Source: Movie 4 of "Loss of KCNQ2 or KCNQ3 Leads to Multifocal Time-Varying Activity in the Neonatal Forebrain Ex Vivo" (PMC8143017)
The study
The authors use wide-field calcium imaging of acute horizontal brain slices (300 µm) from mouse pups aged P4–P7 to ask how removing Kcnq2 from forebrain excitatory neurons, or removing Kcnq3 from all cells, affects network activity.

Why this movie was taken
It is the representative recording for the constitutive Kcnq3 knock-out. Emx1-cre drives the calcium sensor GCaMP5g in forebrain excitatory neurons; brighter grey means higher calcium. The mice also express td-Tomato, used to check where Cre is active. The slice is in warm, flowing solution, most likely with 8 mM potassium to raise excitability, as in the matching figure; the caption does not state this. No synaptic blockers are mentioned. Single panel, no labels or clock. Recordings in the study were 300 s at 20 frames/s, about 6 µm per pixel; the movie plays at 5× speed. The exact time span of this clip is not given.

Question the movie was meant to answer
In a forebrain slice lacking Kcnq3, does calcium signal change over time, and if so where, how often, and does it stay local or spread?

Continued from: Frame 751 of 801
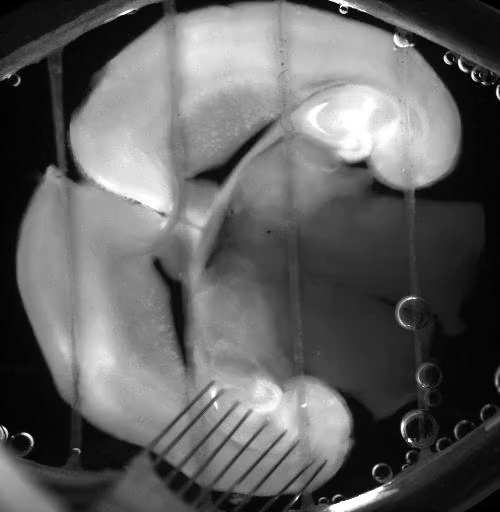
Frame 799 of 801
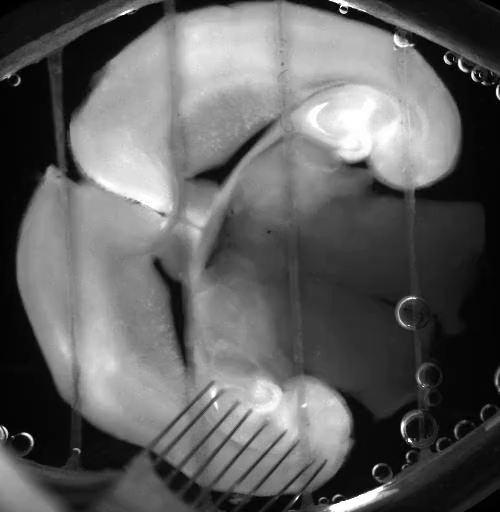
The travelling focus goes on bursting to the end of the clip. Its neurons flare at about frame 765, lose most of that calcium by 775, flare again less strongly near 787 and are fading by 799. These are the latest beats of its regular rhythm, now about 22 frames apart (at most some 8 s if the clip spans no more than 300 s), in deep lateral neocortex well away from the frontal cortex where the focus began. Such rapid, repeated reversal favours synchronized firing over persistent calcium overload in dying cells.

The posterior temporal-entorhinal network gives one last small volley near frame 761 and is then quiet, consistent with depression after its long discharge. The adjacent hippocampus brightens again weakly at about 781–787, in the same layer that fired at 699. The medial frontal cortex stays steady.

Across the movie, this Kcnq3-null slice generates local activity at several sites: fast regional bursts, a prolonged discharge and a slowly travelling focus. None generalizes, and without a control in this movie the cause cannot be assigned to KCNQ3 loss.

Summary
Emx1-lineage excitatory neurons excite one another through recurrent synapses, while M-current normally restrains repetitive firing. In this Kcnq3-null slice, GCaMP5g reports recurring local network activity. The clip's time span is unknown: one frame is at most about 0.4 s if it spans no more than 300 s, and probably about 0.2 s, since a companion movie of 1,501 frames would then fill a 300 s recording.

One medial frontal cortex and a small focus in the opposite posterior cortex finish earlier events. Posterior temporal-entorhinal neurons burst in deep and superficial layers near frames 21, 47, 99, 115, 169, 219, 261, 307, 353 and 395. Each burst peaks within a few frames and mostly fades within ten, which fits synaptic recruitment and fast shutdown. From frame 433 they discharge continuously in volleys 6–8 frames apart. The entorhinal end ignites at 527–535 and outlasts the rest, and the volleys slow before ending near 761.

A focus in the other hemisphere travels steadily from frontal to lateral cortex and pulses every 16–22 frames after about frame 509. Lateral neocortex bursts near frames 80 and 517, a lateral frontal patch near 211, and a hippocampus at 699 and weakly at 783. Synaptic depression, potassium currents and extracellular potassium probably shape these rhythms, but were not measured.

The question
Yes, calcium changes repeatedly, mostly in one posterior temporal-entorhinal cortex and in the travelling focus opposite, with rarer events in lateral and frontal neocortex and hippocampus. Isolated posterior bursts start about 40–54 frames apart, with two shorter gaps of 26 and 16. Activity stays regional. Posterior bursts fill a variable part of their region but stop at its lateral border, lateral neocortical bursts sweep a short way backward, and the frontal focus creeps along the deep layers by about a third of the slice's length.

The movie answers "where", "how often" in frames, and "local or spreading" clearly (frames 21, 81, 115, 433–551, 699, 765); rates in seconds remain approximate. In the study's control movie with 8 mM potassium, posterior cortex and hippocampus also burst while the rest of neocortex stays essentially silent, so posterior bursting alone does not need KCNQ3 loss. The neocortical events here are absent from that one control, but single slices cannot prove the cause.

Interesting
1. The frontal focus travels continuously, roughly 0.9 mm on the stated scale, at about 0.4 mm/min if a frame is 0.2 s. That is well below the 2–9 mm/min of cortical spreading depolarization [PMC5602748], though the scale may be underestimated. In the study's Kcnq2-null movie with synaptic blockers, a frontal zone also creeps along with its rear switching off, so fast synapses may not be needed. The travel is clear; its mechanism is not. Potassium-sensitive electrodes and glutamate and GABA blockers applied to this genotype would test it.

2. The posterior network passes from isolated bursts to a rhythmic discharge that steps into the entorhinal end and slows before stopping. Failing inhibition or chloride loading could drive the transition, and pump or potassium currents the slowing. I am confident of the rhythm. Field recording with chloride imaging would test the causes.

3. Posterior bursts stop at a lateral border and vary in how far they reach toward entorhinal cortex. Weak connections, inhibition or slicing damage could explain the border; the tined device may hide or injure the opposite partner, where one focus was active early. Moving the device, stimulating across the border and blocking GABA-A receptors would help.

